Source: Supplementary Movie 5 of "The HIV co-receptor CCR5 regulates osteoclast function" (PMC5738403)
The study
The authors block or delete CCR5 in human and mouse osteoclasts, the cells that resorb bone, and examine their differentiation, cytoskeleton, movement and function in culture and in mice.

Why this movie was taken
It is the wild-type (Ccr5+/+) half of a pair with Ccr5-deficient cells, from a chemotaxis chamber assay with a gradient of M-CSF. The cells are called osteoclasts in the movie description, bone marrow cells in the text and bone marrow-derived macrophages in the methods. It is a single-panel IMARIS tracking display, not the raw image. Coloured lines are cell tracks, coloured by time from blue (0) to red; the white spheres presumably mark tracked cell positions, but this is not explained. The methods give one image per minute for 1.5 h with a ×10 lens; no clock is printed, and the match between movie frames and real time is unsure. The direction of the gradient in the frame is not stated. Scale bar 100 µm.

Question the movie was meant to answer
How do wild-type cells move in an M-CSF gradient, in what direction and how fast?

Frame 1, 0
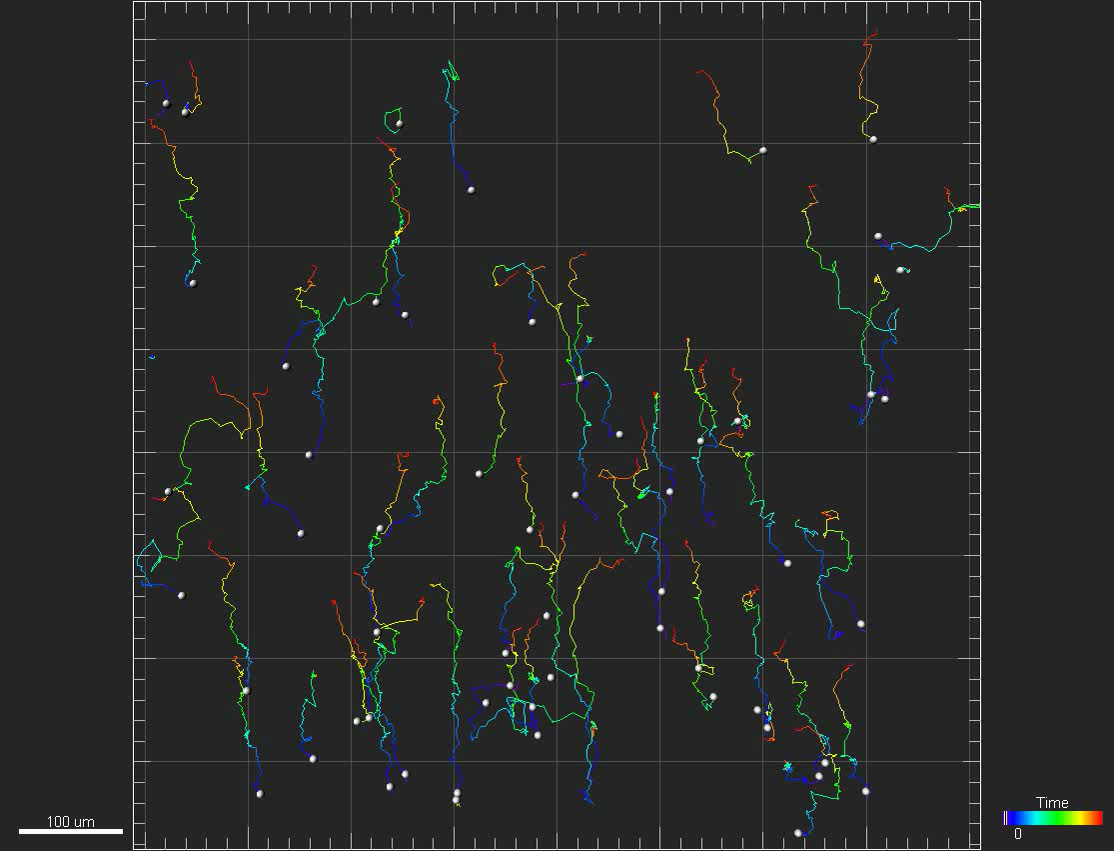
These wild-type cells, macrophage-lineage osteoclast precursors or osteoclasts depending on which part of the paper names them, are crawling in a gradient of M-CSF. In other work, M-CSF activates its receptor CSF1R, and PI3K signalling then drives actin-rich protrusion and motility (PMC3296313), while bone marrow-derived macrophages steer up M-CSF gradients (PMC3562318). Stronger signalling on the side facing more ligand probably biases protrusion that way, while adhesions form in front and release behind. CCR5, a Gi-coupled chemokine receptor, is intact here, so this is the baseline for asking whether its loss alters speed or steering.

The spheres mostly sit at or near the early ends of tracks, so the cells are probably near their starting points, but the display already draws their later routes. Those routes show a population with a strong shared bias: most run roughly parallel from early to late in the same direction, many covering 100–250 µm. That suggests chemotaxis, probably up the M-CSF gradient, though its direction is not given and flow or drift could also align paths. Small zigzags suggest repeated steering corrections, while a few cells loop, turn sideways or barely advance. Some drawn routes begin only at mid-to-late times, yet a sphere already sits at the start of several of them, so these cells are probably present but not yet travelling. If the longest route spans 90 minutes, its net speed approaches 2–3 µm/min, a provisional upper figure.

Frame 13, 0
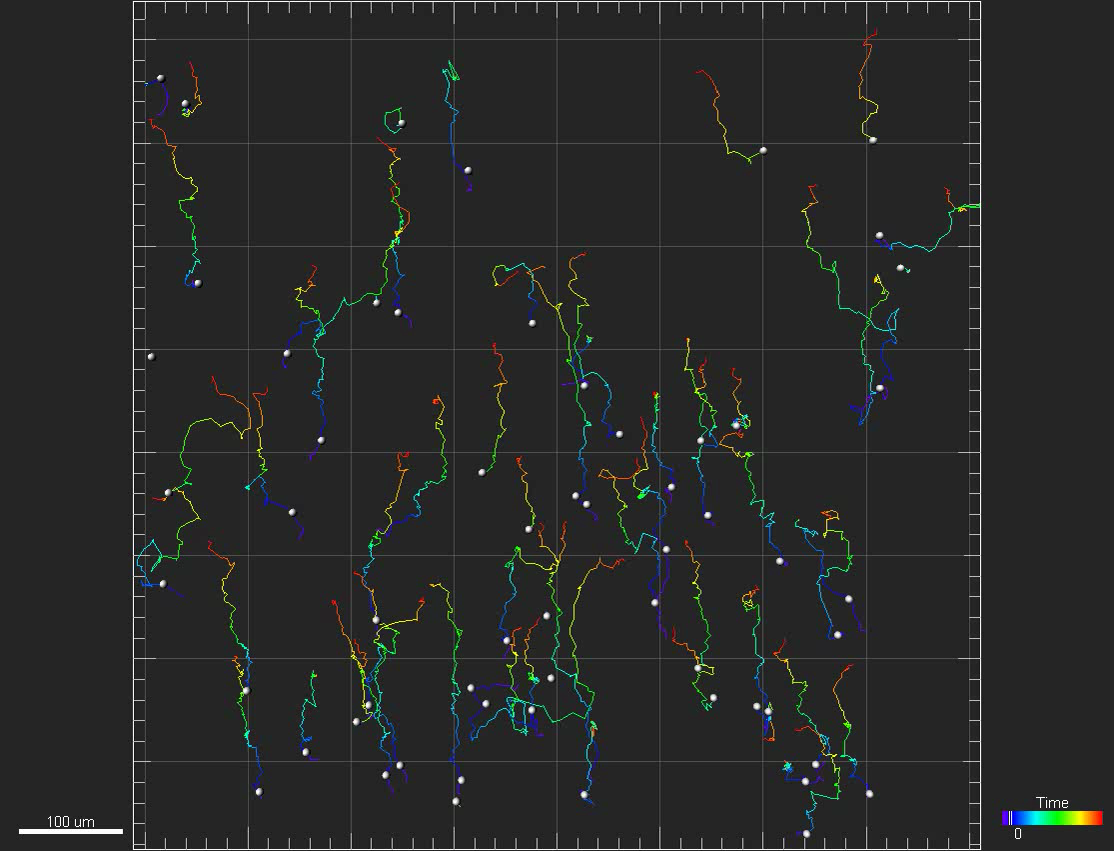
The population has begun to move, but unevenly: some cells crawl at once along the shared axis while others stay nearly still. The quickest cell advances about 40 µm and several others about 18–26 µm, mostly in the common direction. One cell near the base of the central cluster instead runs almost perpendicular for roughly 35–40 µm, so fast crawling and steering seem separable. Probably M-CSF raises protrusive activity, while polarity aligned to the gradient takes time or fails in some cells.

The spheres at the starts of several mid-to-late tracks barely shift, so these cells are paused before a later departure, perhaps held by adhesions or not yet polarised. A few spheres newly appear on early tracks, probably through gaps in tracking rather than arrivals. The display has advanced five steps, about 5 minutes at the stated one image per minute, so the quickest cell makes about 8 µm/min, well above the net 2–3 µm/min.

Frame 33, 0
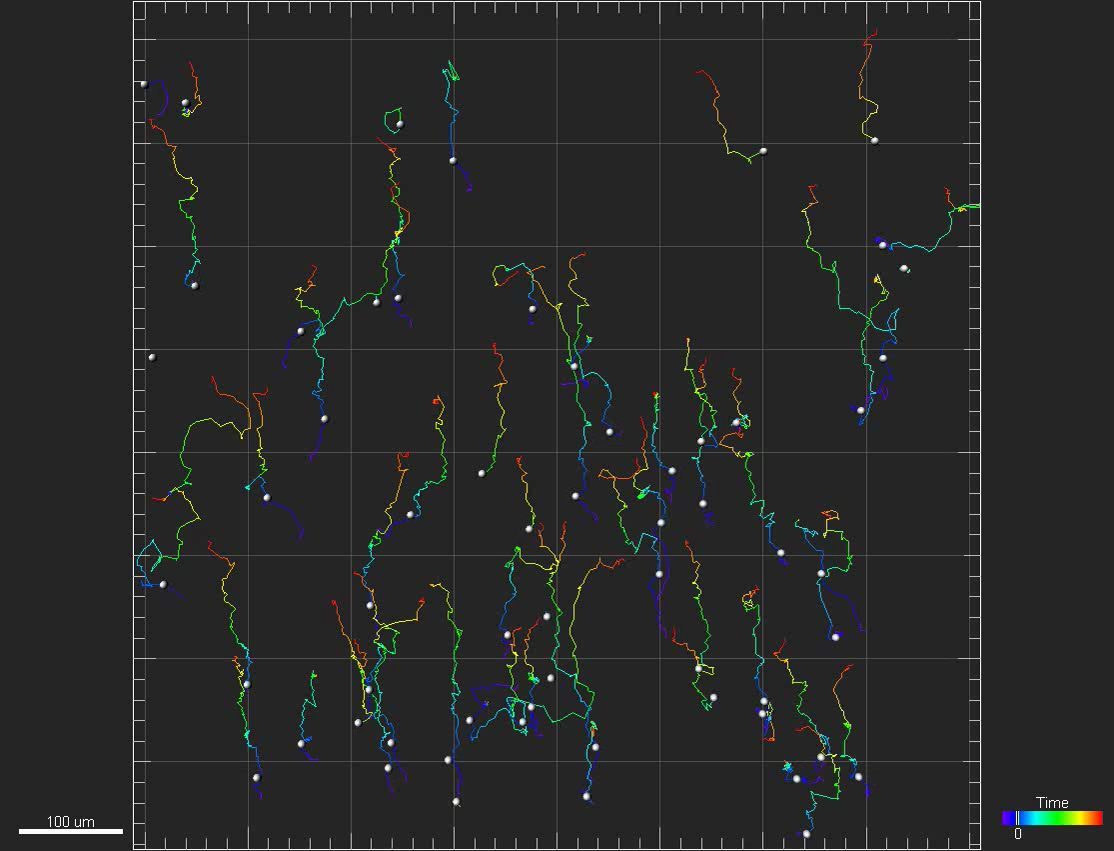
The responding cells are now holding their polarity instead of just starting to move. Several advance about 20–30 µm along the shared axis, and two neighbours in the central group travel steadily in file. The fastest, toward one flank, covers about 35 µm diagonally, mostly in the second half of the interval. At one image per minute, about 7 minutes passed, giving these cells roughly 3–5 µm/min, above the net estimate.

Other cells beside them hardly move, including most of those thought to be paused. Such mixed behaviour argues against uniform flow carrying everything and favours active crawling, probably sustained by repeated CSF1R-driven protrusion at one front. The near-still cells may be less polarised or more firmly attached.

In the basal cluster, cells wander with little forward gain, and one ends up farther back. They are motile but poorly steered, so intact CCR5 does not guarantee alignment. Several tracked positions appear or vanish, which may be tracking gaps rather than arrivals or losses.

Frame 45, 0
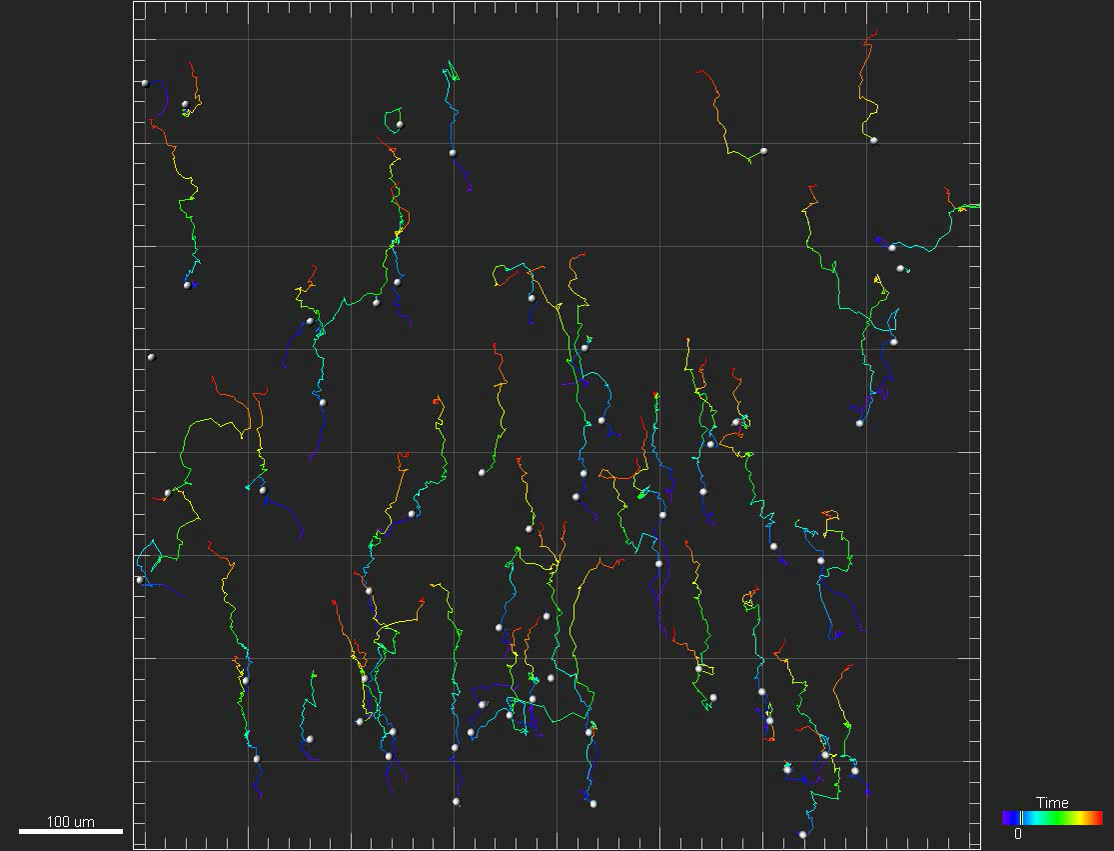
The wild-type cells mostly keep their polarity toward the shared direction, but they advance unevenly, which fits crawling with repeated local corrections. Many gain about 10–20 µm, and the two neighbours travelling in file continue, now only some 8–11 µm each. At one image per minute, roughly 4 minutes passed, so the better movers again reach about 3–5 µm/min.

Other cells break from the axis: one at a flank moves about 20 µm almost perpendicular to it, and a few slip back 8–13 µm. Probably a side protrusion briefly wins over the M-CSF-biased front before the cell reorients, as its later route will show.

Most of the cells I called paused are still nearly motionless while neighbours crawl past, which further weakens uniform flow. Their immobility could reflect firm adhesion or weak polarisation; the tracks cannot separate these. A few tracked positions appear or vanish, which need not mean cells arrived or died.

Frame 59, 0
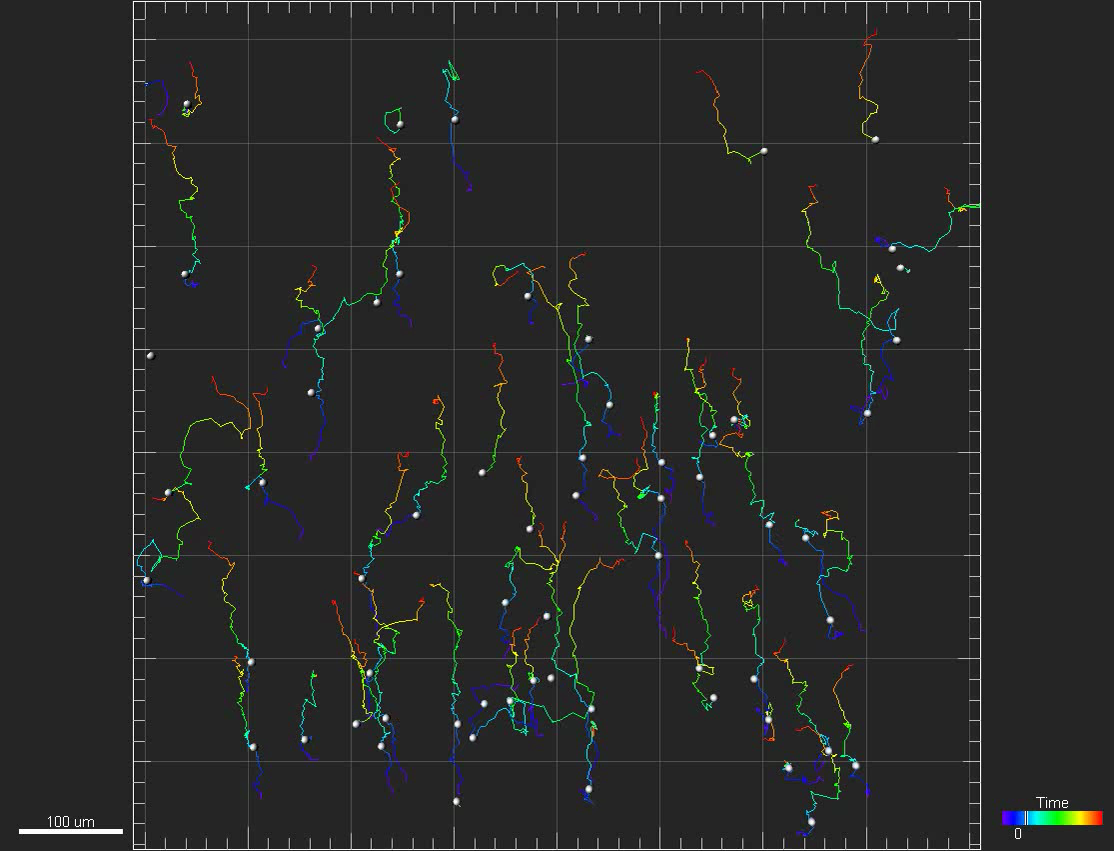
Wild-type cells are mostly extending runs they had already begun, and the fastest keep their polarity without a break: one cell ahead of the central group gains about 32 µm along the shared axis, and several others gain 20–26 µm. At one image per minute, 5 minutes passed, so these cells move at roughly 4–6 µm/min. Probably each keeps one dominant M-CSF-driven actin front while its rear adhesions release in step.

Steering still varies. One of the faster cells veers obliquely late in the interval, and another slips about 10 µm sideways and back, as if competing protrusions briefly win.

Two cells in the basal cluster now advance about 14–18 µm along the axis while others there barely move, so my poorly steered reading does not hold for the whole group; some probably gained alignment late.

The first waiting cells now leave: about a quarter of those still so far have moved more than 12 µm, so waiting can end. The rest remain almost still, which continues to argue against flow. Newly appearing positions on early tracks probably reflect tracking rather than arrivals.

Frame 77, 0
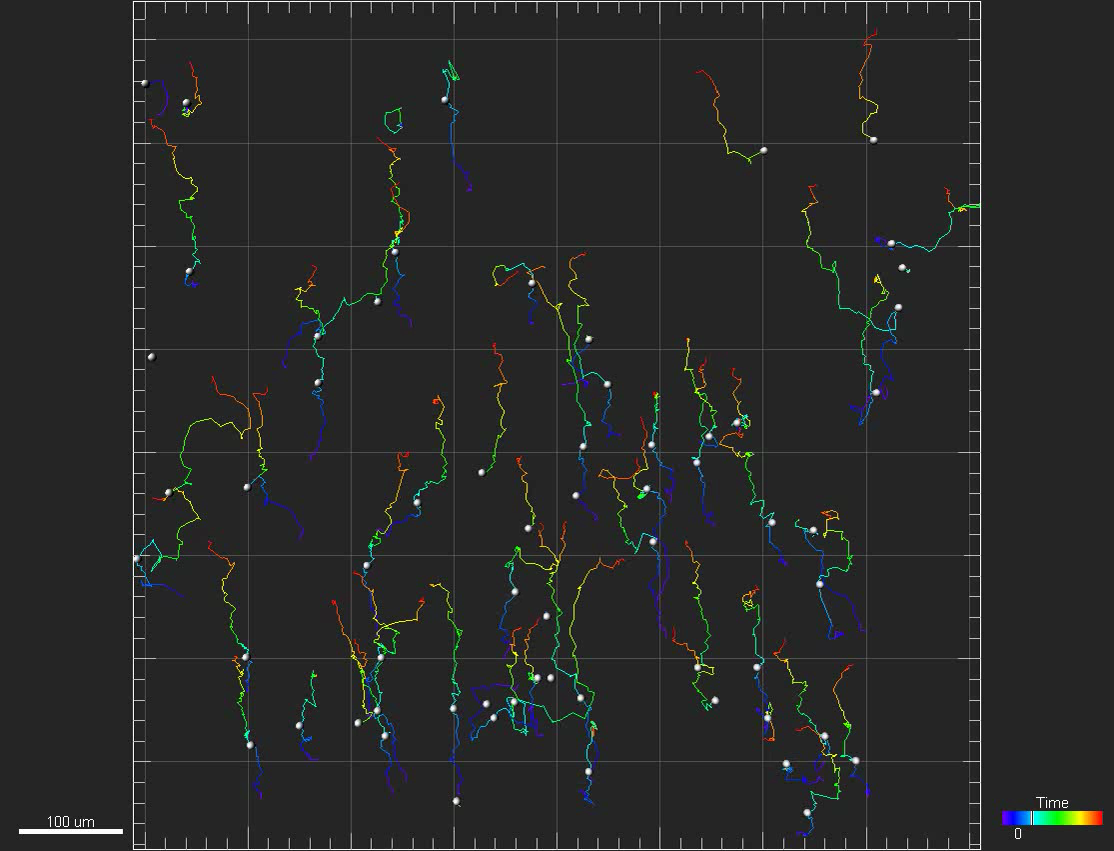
The wild-type cells largely keep their common heading, but their progress comes in uneven steps. The fastest, on one flank, gains about 35 µm, most of it in one abrupt advance midway, followed by a slight setback and slower movement. Its adhesive rear may have released suddenly and pulled the body toward the M-CSF-driven front, though a jump in the tracked position could look the same. Another cell gains about 30 µm and several gain 17–22 µm. At one image per minute, 6 minutes passed, so typical good movers make roughly 3–4 µm/min and the fastest about 6.

Polarity remains correctable: in the central group one cell veers about 17 µm obliquely sideways while its neighbours go forward, and elsewhere one shifts about 15 µm nearly perpendicular to the shared axis. In the basal part of the central group, one cell advances about 28 µm diagonally, partly along the axis, while nearby cells barely move. Most paused cells still hold their places, so local differences in adhesion or polarity probably persist under the same gradient.

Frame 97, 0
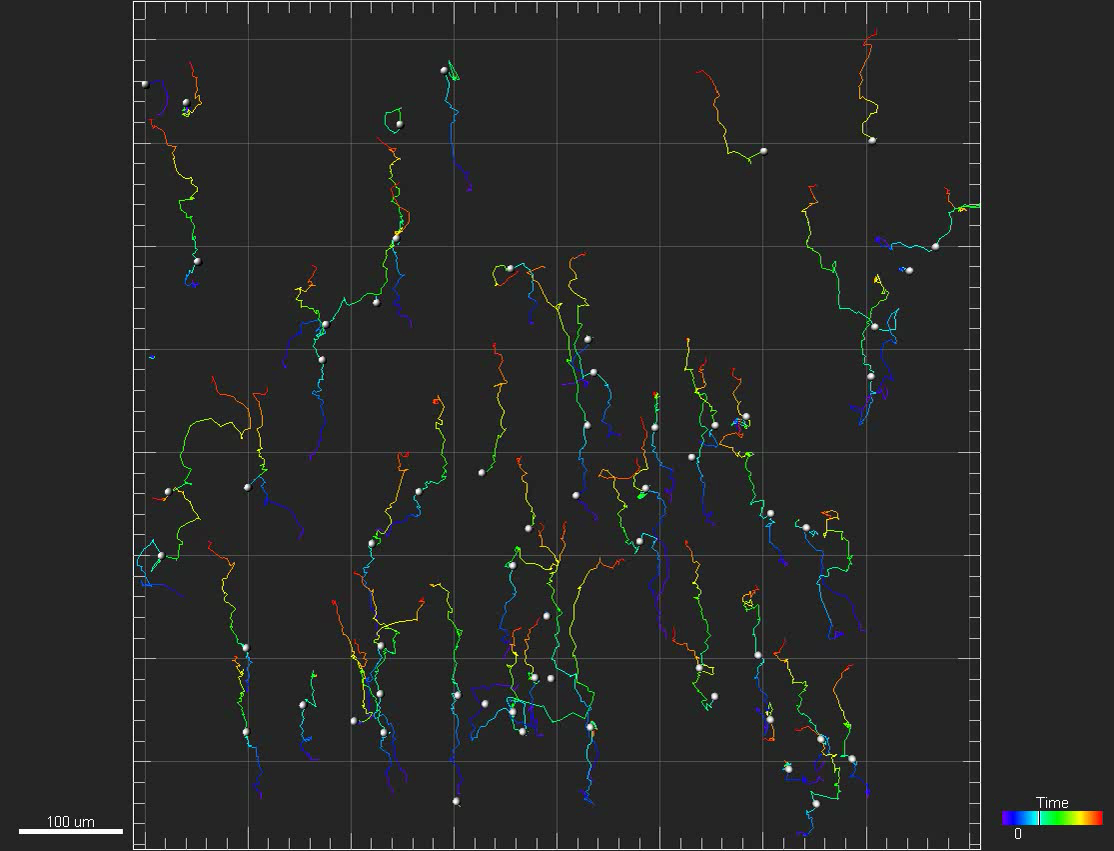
The wild-type cells stay highly motile, but speed and steering come apart more clearly here. At one image per minute, 7 minutes passed. The two fastest cells each cover roughly 43 µm (about 6 µm/min): one at the base of the central group climbs steadily along the shared axis, while one on a flank runs almost perpendicular to it. Sustained actin-driven crawling therefore does not require alignment, and probably reflects a stable front that is only biased by M-CSF. Many other cells gain 10–29 µm along the axis.

Ahead of the central group, a cell that had been advancing turns sideways by about 25 µm, and in the basal cluster one retreats nearly 30 µm as its neighbour drifts sideways. The flank cell that had just made the longest advance also turns back, about 30 µm obliquely. Such simultaneous opposed movements are hard to explain by uniform flow.

Most paused cells remain still. One tracked position vanishes after its cell draws up near a paused neighbour; the display cannot distinguish lost tracking from cell contact or fusion.

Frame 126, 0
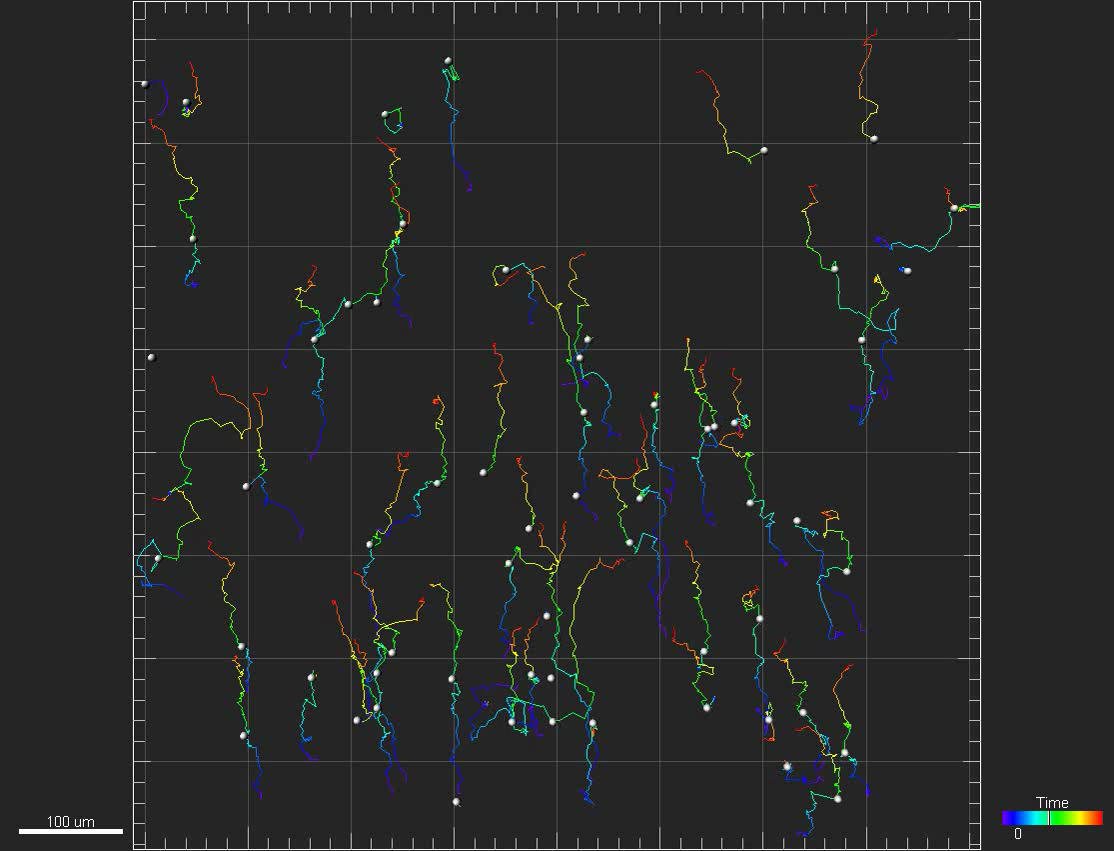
Several wild-type cells now turn back onto the shared heading, so stray runs can be corrected. The flank cell that ran almost perpendicular turns and gains about 40 µm, mostly along the axis. Nearby, the fastest cell first travels obliquely, then swings onto the axis, covering about 65–70 µm. At one image per minute, 10 minutes passed, giving this cell nearly 7 µm/min, while other good movers gain 20–36 µm (2–4 µm/min). Such turns probably mean CSF1R signalling reorients an existing actin front toward more M-CSF.

Persistence is limited, though: the base cell that climbed steadily now almost stops, and one in the basal cluster moves 35–40 µm sideways in the later part.

More of the initially still cells have left, including one in the central group after more than 40 minutes of waiting; roughly half still hold position. Mixed departure times keep active crawling a better reading than flow. One migrating cell comes up beside a near-still neighbour; both positions persist, giving no sign of fusion, and elsewhere positions lost may be tracking endings.

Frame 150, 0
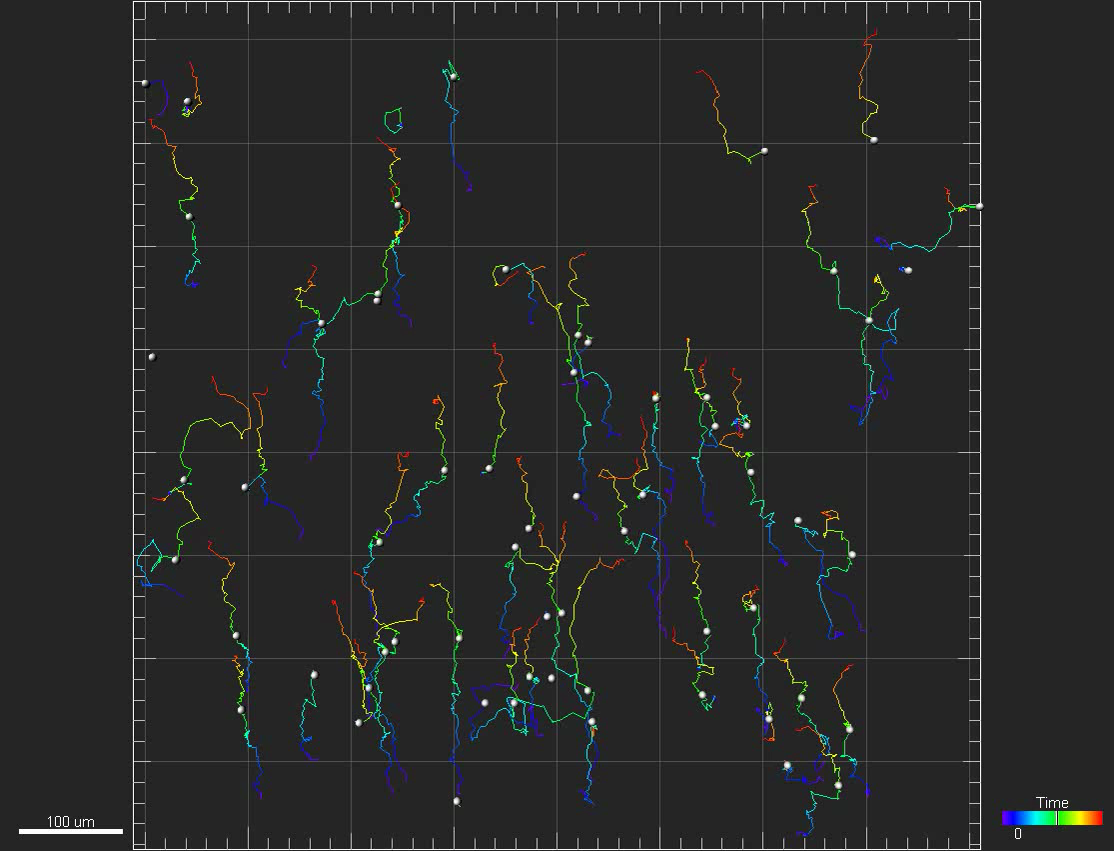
The wild-type population keeps climbing along the shared axis, and one stray run shows how a cell recovers its steering. In the basal cluster, the cell that had been moving sideways runs another 30–35 µm to the stalled base cell. Their tracked positions coincide for about two minutes, then separate late as one, probably the newcomer, turns onto the axis and advances about 30 µm. This separation argues against fusion; M-CSF sensing, contact-dependent repolarisation or both could explain the turn.

At one image per minute, about 8 minutes passed. Two central-group cells gain about 40 µm (5 µm/min), while many others gain 15–30 µm.

Elsewhere, a leading cell slips back about 17 µm, and two cells travel 25–30 µm sideways, one stopping beside a near-still neighbour. Several paused cells still barely move beside active crawlers, so neither M-CSF nor intact CCR5 ensures departure or alignment. A few positions appear or vanish, possibly through tracking.

